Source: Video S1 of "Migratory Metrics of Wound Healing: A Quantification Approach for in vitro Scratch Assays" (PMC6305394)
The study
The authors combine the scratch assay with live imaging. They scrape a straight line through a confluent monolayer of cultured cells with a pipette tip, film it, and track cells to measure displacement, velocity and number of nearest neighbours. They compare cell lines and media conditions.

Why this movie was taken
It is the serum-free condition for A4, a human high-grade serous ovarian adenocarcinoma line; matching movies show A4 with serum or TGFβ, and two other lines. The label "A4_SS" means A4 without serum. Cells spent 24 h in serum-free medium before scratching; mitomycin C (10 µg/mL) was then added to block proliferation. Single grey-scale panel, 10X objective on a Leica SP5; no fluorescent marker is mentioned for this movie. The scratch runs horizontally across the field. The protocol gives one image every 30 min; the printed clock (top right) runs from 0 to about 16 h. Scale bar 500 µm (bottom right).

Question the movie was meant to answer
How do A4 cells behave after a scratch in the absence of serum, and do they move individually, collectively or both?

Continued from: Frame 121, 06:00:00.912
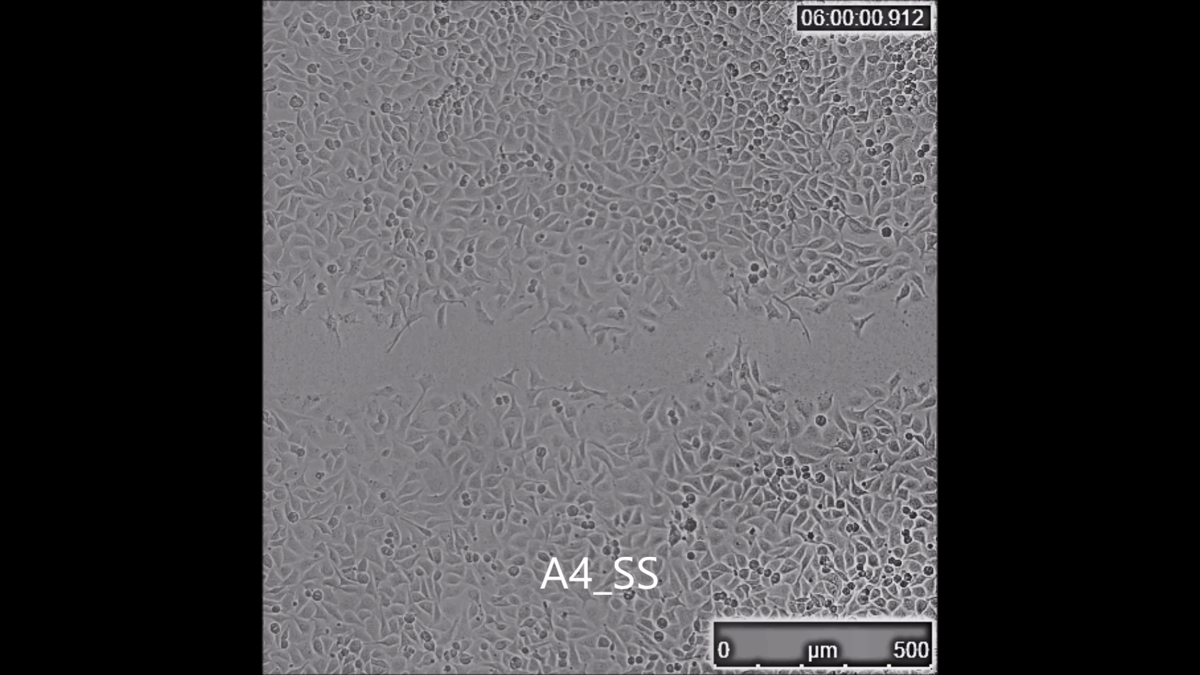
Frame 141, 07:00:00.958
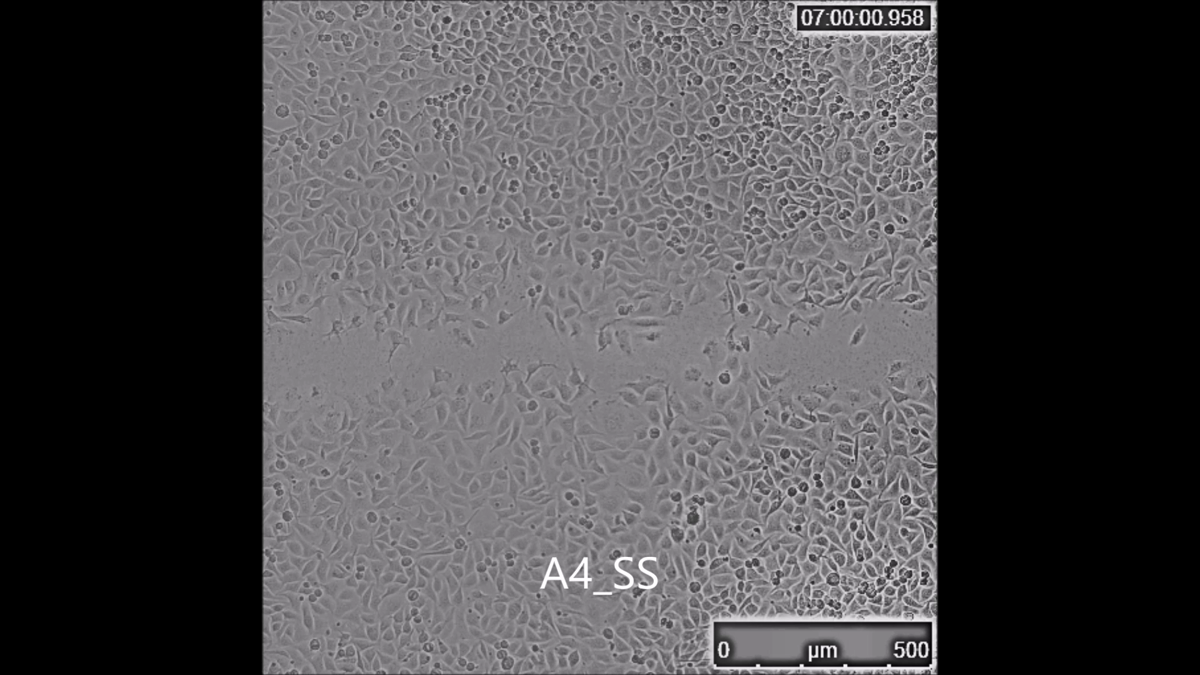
The starved sheet is close to bridging the wound at the lower-margin wedge, while the gap to the right is still roughly 150 µm wide. The wedge tips gain another 15-30 µm and now lie within a few tens of µm of the upper cells, though contact is not clear. The wedge's tip cells have become compact and less tightly packed, so their cooperation looks loose.

Long processes have different outcomes. The far-left upper leader's body moves about 50 µm along its process, probably because adhesions held while myosin contracted, whereas the right-hand one shortens with less advance. The scout loses its prongs, becomes a spindle and moves about 25-30 µm, mostly early.

Division again runs to completion: the round cell near the lower edge becomes a touching pair within half an hour and is gone as a round pair by the next, so its daughters have probably respread. A wedge cell has itself rounded up, perhaps also for mitosis.

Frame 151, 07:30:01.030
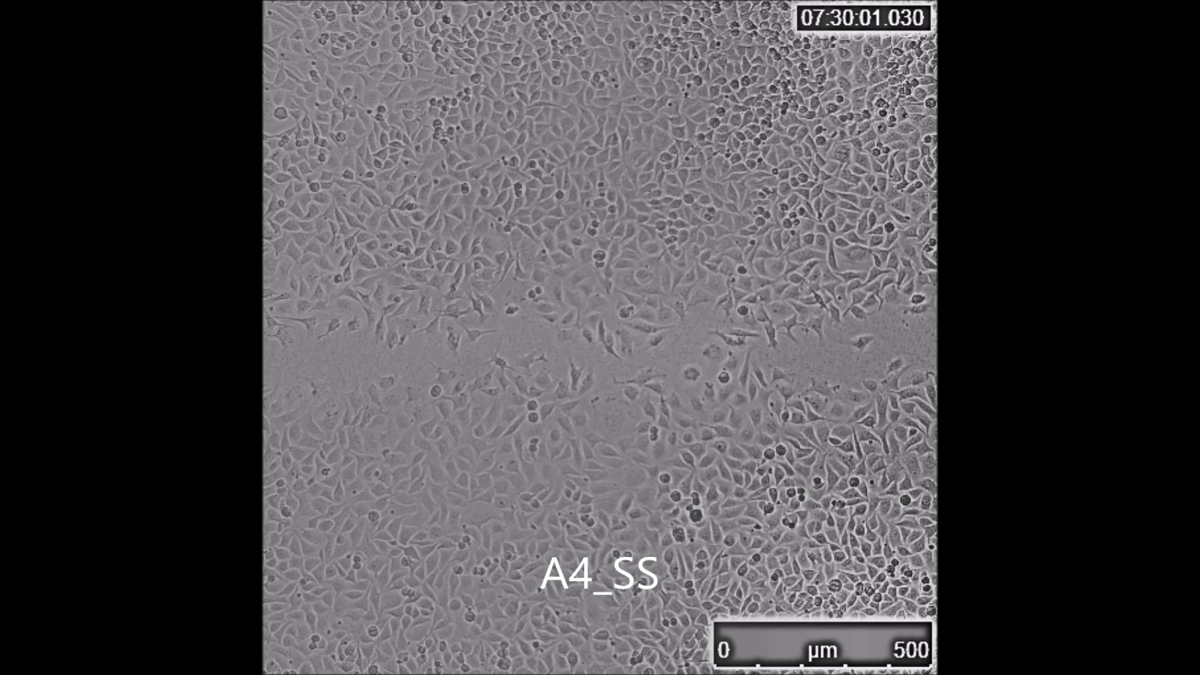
The starved sheet is about to bridge the wound, but a new leader is doing it. The wedge tips stall and the tip cells barely move, while a lower-margin neighbour stretches a tapered process about 35 µm toward upper cells now lying along the gap. Their separation is perhaps 10-20 µm, so contact is not yet established. Elsewhere on the upper right, pointed processes gain about 25 µm, and the scout, still alone, moves about 20 µm and changes from spindle to broad triangle, probably re-aiming its protrusion.

Division continues: behind the lower margin, at least two single round cells become touching pairs within this half hour. These cells had probably passed S phase before mitomycin C acted. The rounded wedge cell remains undivided, and a second tip cell is becoming compact and knobbly. Rounding, for mitosis or death, probably weakens substrate grip and may explain the stall (in HeLa cells, focal adhesions shrink or disassemble at mitotic entry; PMC9106588), leaving less engaged neighbours to take over.

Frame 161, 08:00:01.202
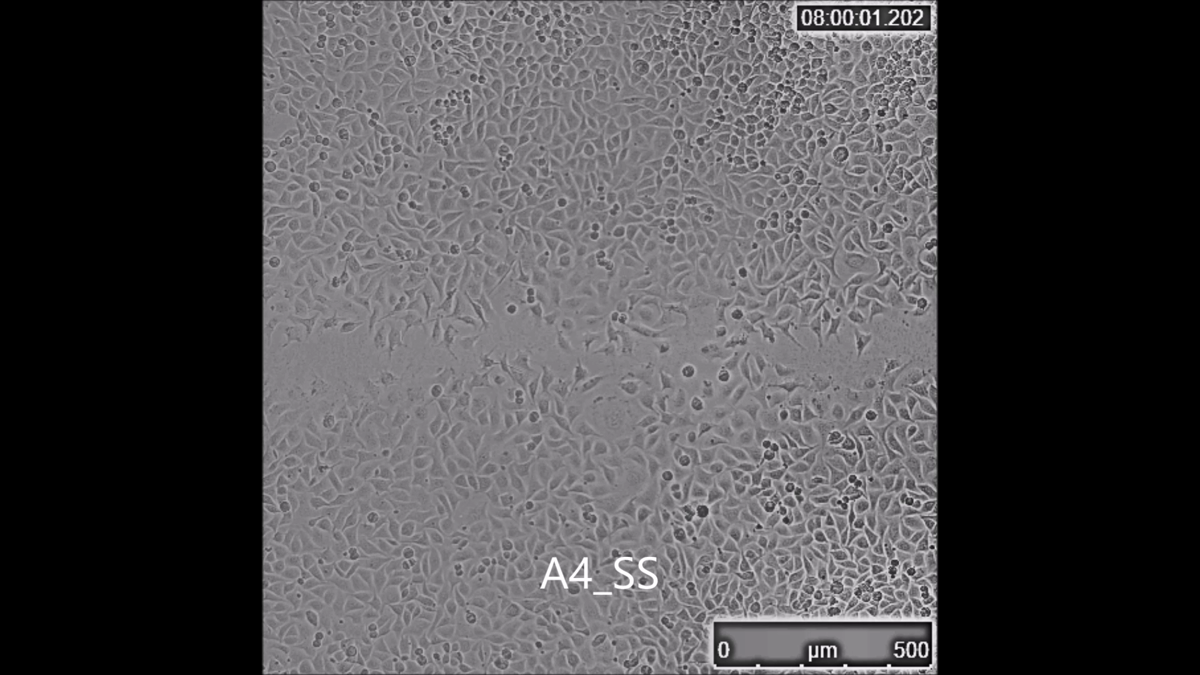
The wound still has not clearly closed at its narrowest point, partly because cells there are leaving the migratory state to round up. The second wedge-tip cell, compact and knobbly before, is now smooth and round, which favours mitosis over the death I considered. The first remains undivided after about an hour, and a third cell just behind them is also rounding. The neighbouring leader has held its tip while its body catches up, leaving perhaps 10-20 µm to the upper cells, one of which has contracted from a long spindle.

Elsewhere the front still explores: the scout turns to point across the gap with little body movement, and an upper-right cell sends a slender process about 40 µm inward.

Deeper in the lower sheet, more single round cells become touching pairs. My earlier explanation, that these cells had already passed S phase, now seems insufficient: G2 typically lasts only a few hours, so mitomycin's block was probably incomplete, or DNA damage delayed their entry into mitosis.

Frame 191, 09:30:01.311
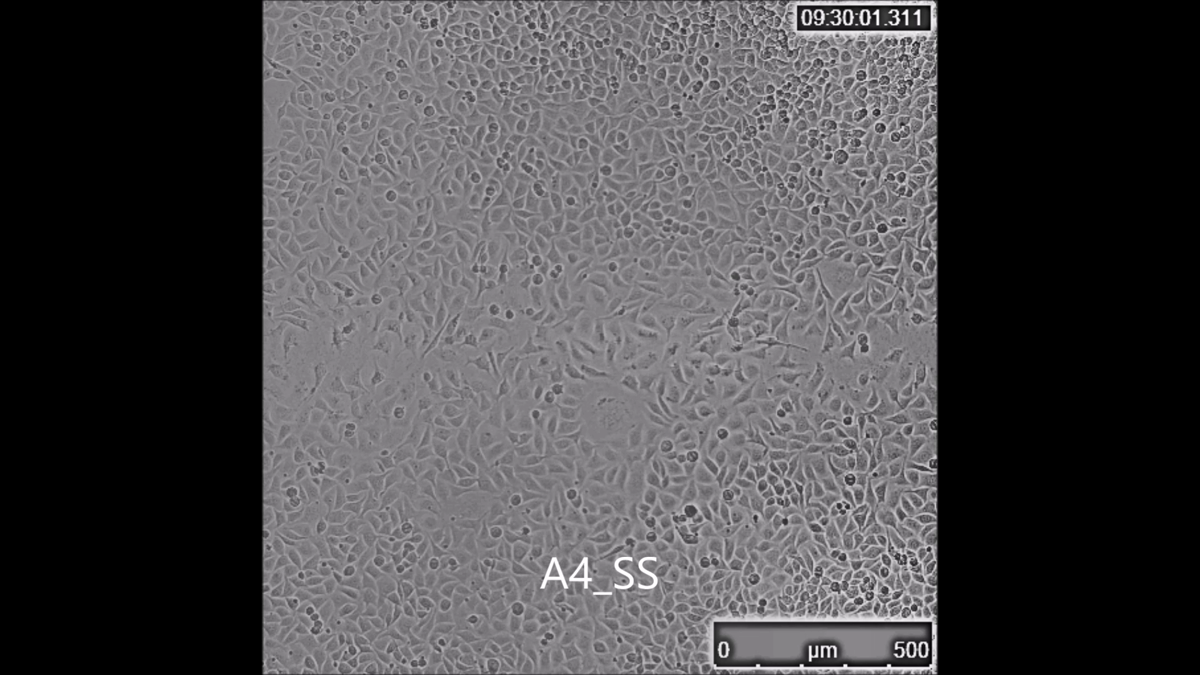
The starved fronts have met: mid-gap, upper and lower cells now intermingle around the former wedge, while the right end remains open by roughly 70-100 µm and the left is crossed by scattered cells and long spindles. Contacts there should now begin to restrain protrusion, though this contrast cannot show whether junctions form. The meeting cells still vary in direction, some lying elongated along the seam, so closure looks like loose infilling rather than two sheets zipping together.

Mitosis only briefly interrupts this. One rounded wedge cell becomes a pair within half an hour, and the others no longer stand out as rounded cells an hour later, probably having respread. At the scout's position, a round body appears by 08:30 and persists: it is very dark and knobbly, and touches a paler, smoother cell that had possibly come up from the upper margin. The two are unequal, so the scout has more likely begun to bleb and die than divided, though an abnormal division is not excluded. Deeper in the lower sheet, small rounded clusters flatten into tight groups of small polygonal cells, as expected of respreading daughters. Division therefore adds cells, but migration still appears to do most of the closing.

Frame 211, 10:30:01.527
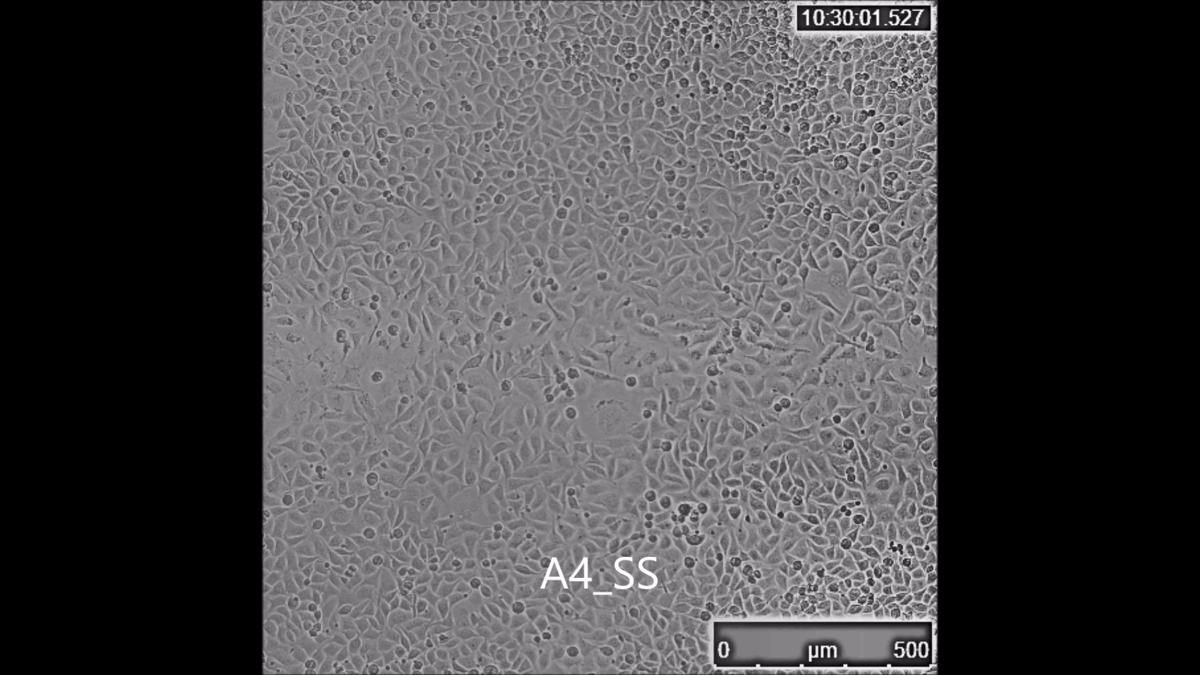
The starved sheet has gone from crossing the wound to filling it in, and net movement slows where the fronts have met. Mid-gap, several cells lie lengthwise along the seam, and one long spindle barely moves all hour; contact from both sides probably suppresses protrusion, as in other cultures. At the still-open right end, an upper leader becomes a broad triangle reaching into the gap while a lower cell sends up points, leaving perhaps 50-60 µm of bare substrate. On the left, thin, flattened cells cover much of the remaining space, so spreading contributes too.

Division continues: in the lower sheet, several single round cells become pairs within half an hour, and rounded cells gather along the seam beside the stationary broad cell. The scout's dark body and its partner have now stayed rounded about two hours without respreading, unlike the pairs that flatten within half an hour to an hour, and a further small dark body lies beside them. This strengthens the case for death there. Dark, compact clumps in the lower sheet suggest some death as well.

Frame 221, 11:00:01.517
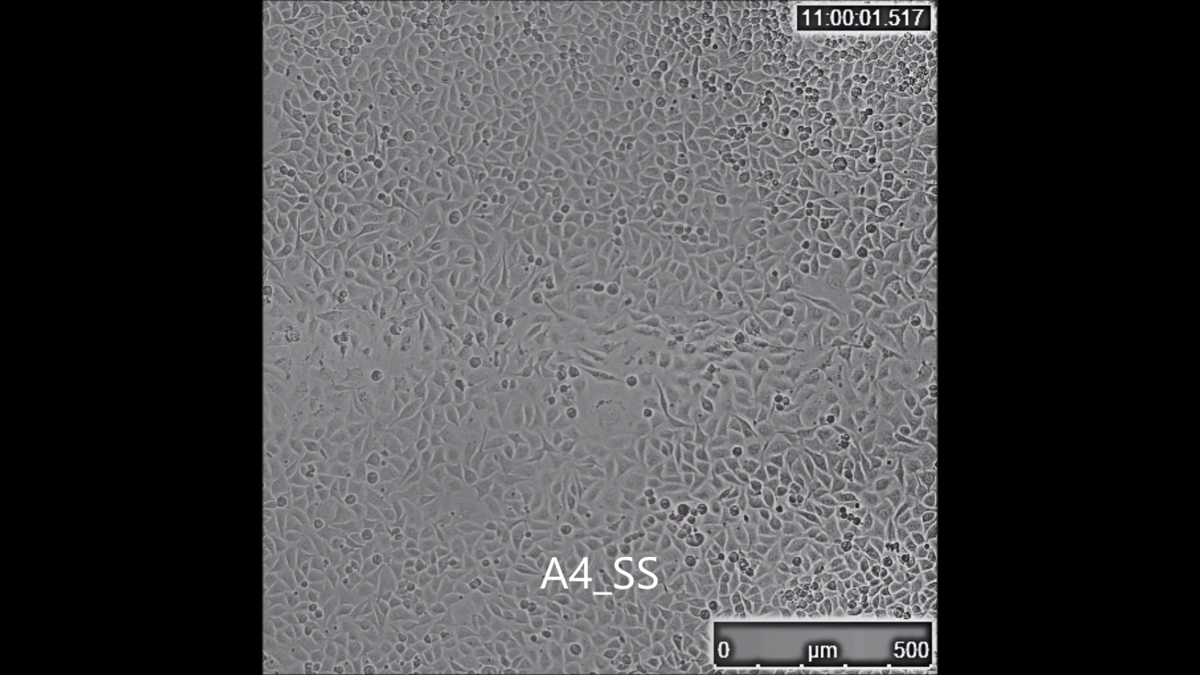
The starved sheet now rearranges more than it advances. Along the seam, the long spindle reported last hour keeps its place for another half hour, which supports contact-limited protrusion. Cells can still change shape strongly after closure: beside the stationary broad cell, one in the lower sheet stretches into a curved spindle about 130 µm long with one end toward the seam, probably because its front pulls while its rear stays attached.

The open right end barely narrows in this half hour. Upper leaders there gain only about 10 µm, and the lower cell facing them draws its point back by roughly 10 µm and becomes knobbly, so protrusion from one side is offset by retraction from the other and perhaps 30-50 µm remains.

Division persists despite mitomycin C. A round pair in the lower right becomes a trio, and a nearby single round cell now looks double, though its knobbly outline leaves blebbing possible. The rounded group beside the broad cell thins out, probably through respreading; the broad cell itself stays put. The scout's dark remains shrink further.

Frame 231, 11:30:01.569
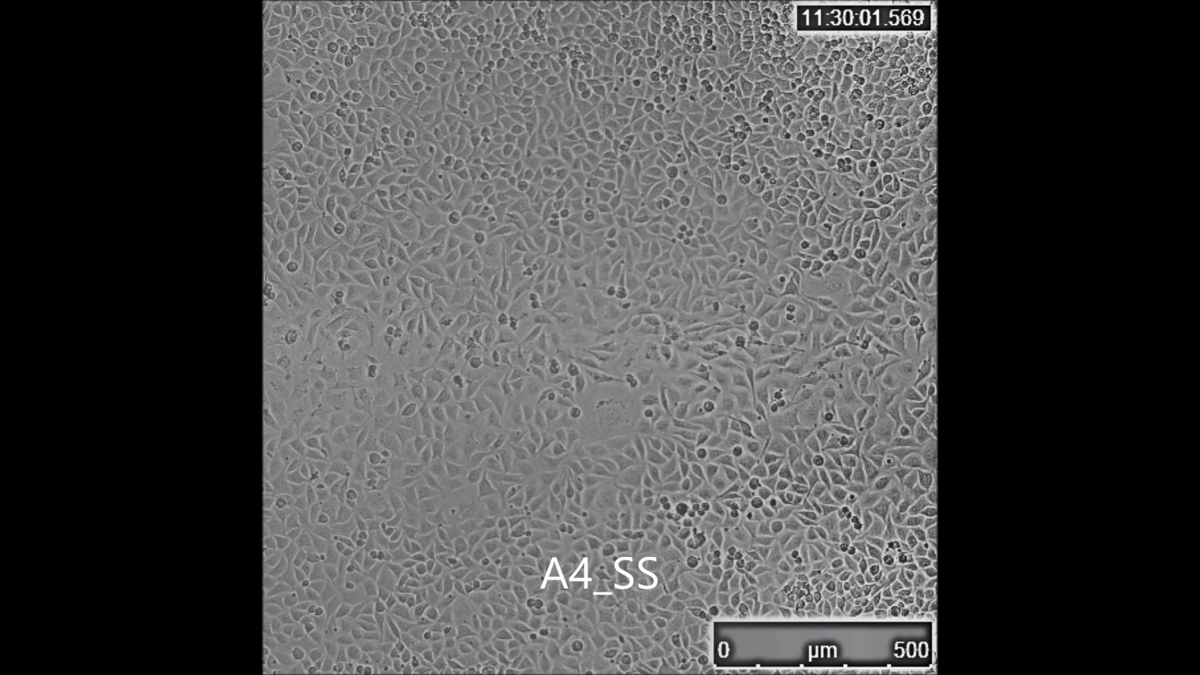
The starved sheet is now bringing the last opening, at its right end, close to bridging from both sides. The upper leader has drawn out a narrow process about 20-25 µm further in, and the lower cell that had pulled back sends a point up again by a similar amount, so their tips lie nearly side by side. The lower cell's retraction was temporary.

Reach again proves reversible: the curved spindle beside the broad cell shortens as its seam-facing end withdraws, probably because its adhesions gave way, while its body stays put. Elsewhere in the lower sheet, another cell lengthens toward the seam.

Division continues behind the lower front, where at least three single round cells become touching pairs and several spread cells newly round up. A large round cell in the upper sheet becomes a lobed cluster, which could be multipolar division or blebbing death.

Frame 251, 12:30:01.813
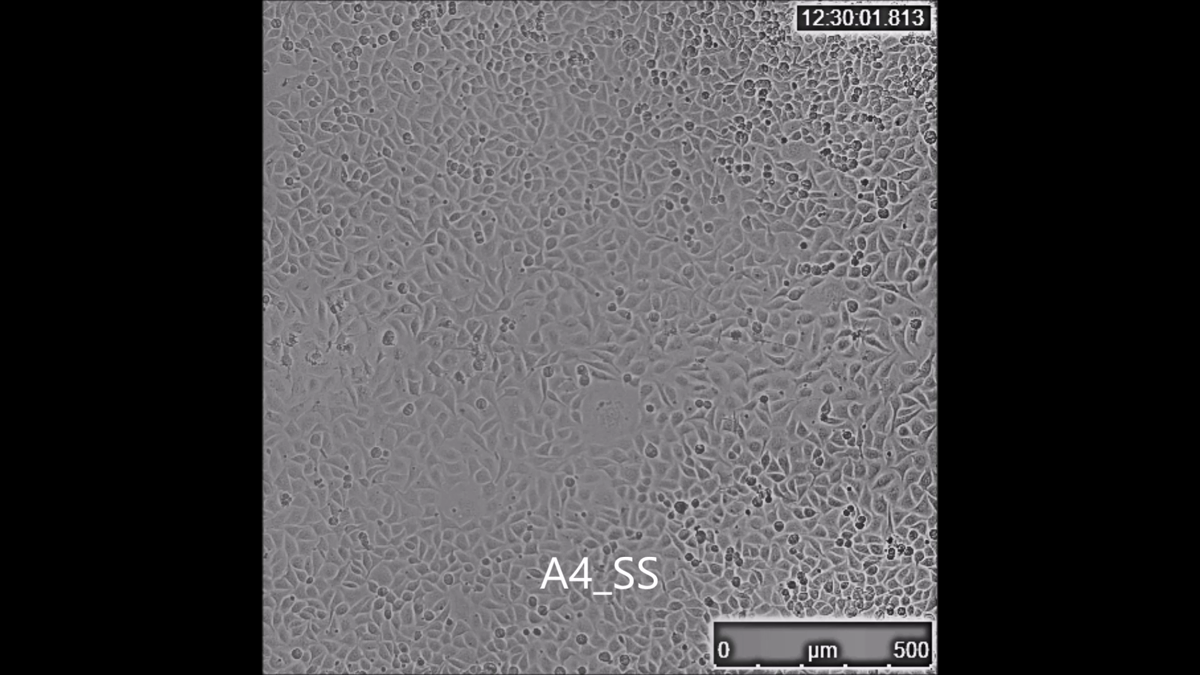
The starved sheet has moved from closing the wound to repopulating it. At the right end, where leaders from both sides faced each other, cells now occupy most of the last opening, leaving only small smooth patches that could be bare substrate or very flat cells. Along the seam, formerly sparse space fills with thin, polygonal cells in varied directions, and a slender spindle entering it from above has shortened. With little free edge left, directional cues are probably weak, so neighbours reshuffle locally.

The scout, which led this margin alone, has ended: its rounded remains break into dark fragments wedged between spreading neighbours, which favours death over a paused division.

Division elsewhere runs its full sequence. In the upper sheet just behind the seam, one round cell becomes a pair in the first half hour and is no longer rounded in the second, while at least two others become pairs only in the second. A rounded pair beside the seam becomes a cluster of three or four, then separates. This supports cytokinesis and respreading over death there, so more than 12 h in mitomycin C has not stopped cells entering mitosis, and division also helps fill the seam. The broad cell below the seam stays put.

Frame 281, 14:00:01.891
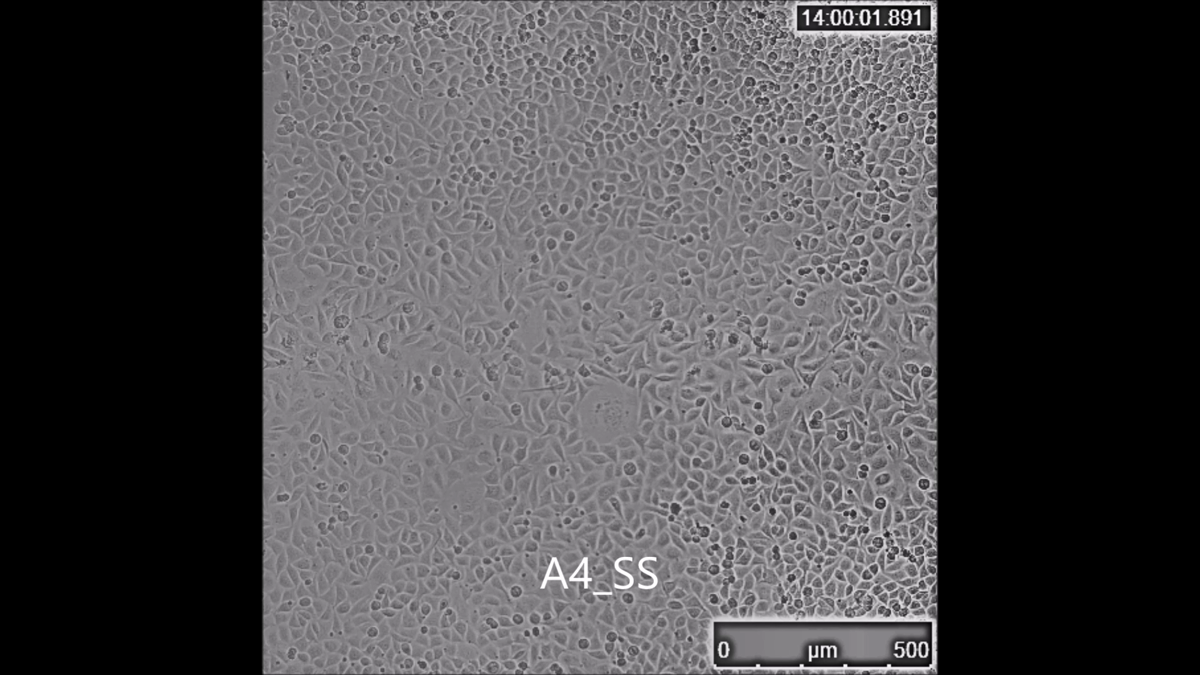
The starved monolayer is now continuous or nearly so, and the seam is remodelled locally without a new net advance. Its cells still look larger and looser than those packed behind it. Near the last opening, one cell has stretched into a tapered, several-armed shape among its neighbours and holds it for at least half an hour, probably pulling on several adhesions without one dominant front. Some smooth patches remain, and they could be very flat cells or small gaps.

Division proceeds at different speeds. Behind the lower front, one cell rounds up by 13:00, is still single at 13:30 and is a pair by 14:00, while a pair nearer the seam flattens within the first half hour. The slower mitosis could reflect mitomycin-damaged DNA delaying chromosome segregation, though this is a guess. The dark, compact clump deeper in the lower sheet is the cell that rounded up with lobes at 03:30; it has not respread in over ten hours, which favours death over mitosis. It was carried about 50 µm toward the wound between 04:00 and 08:00 and has since slid only along the sheet, so living neighbours can carry passive bodies with them.

The broad cell remains in place with a large granular centre; it may be a polyploid giant cell, but without a DNA label this is speculation.

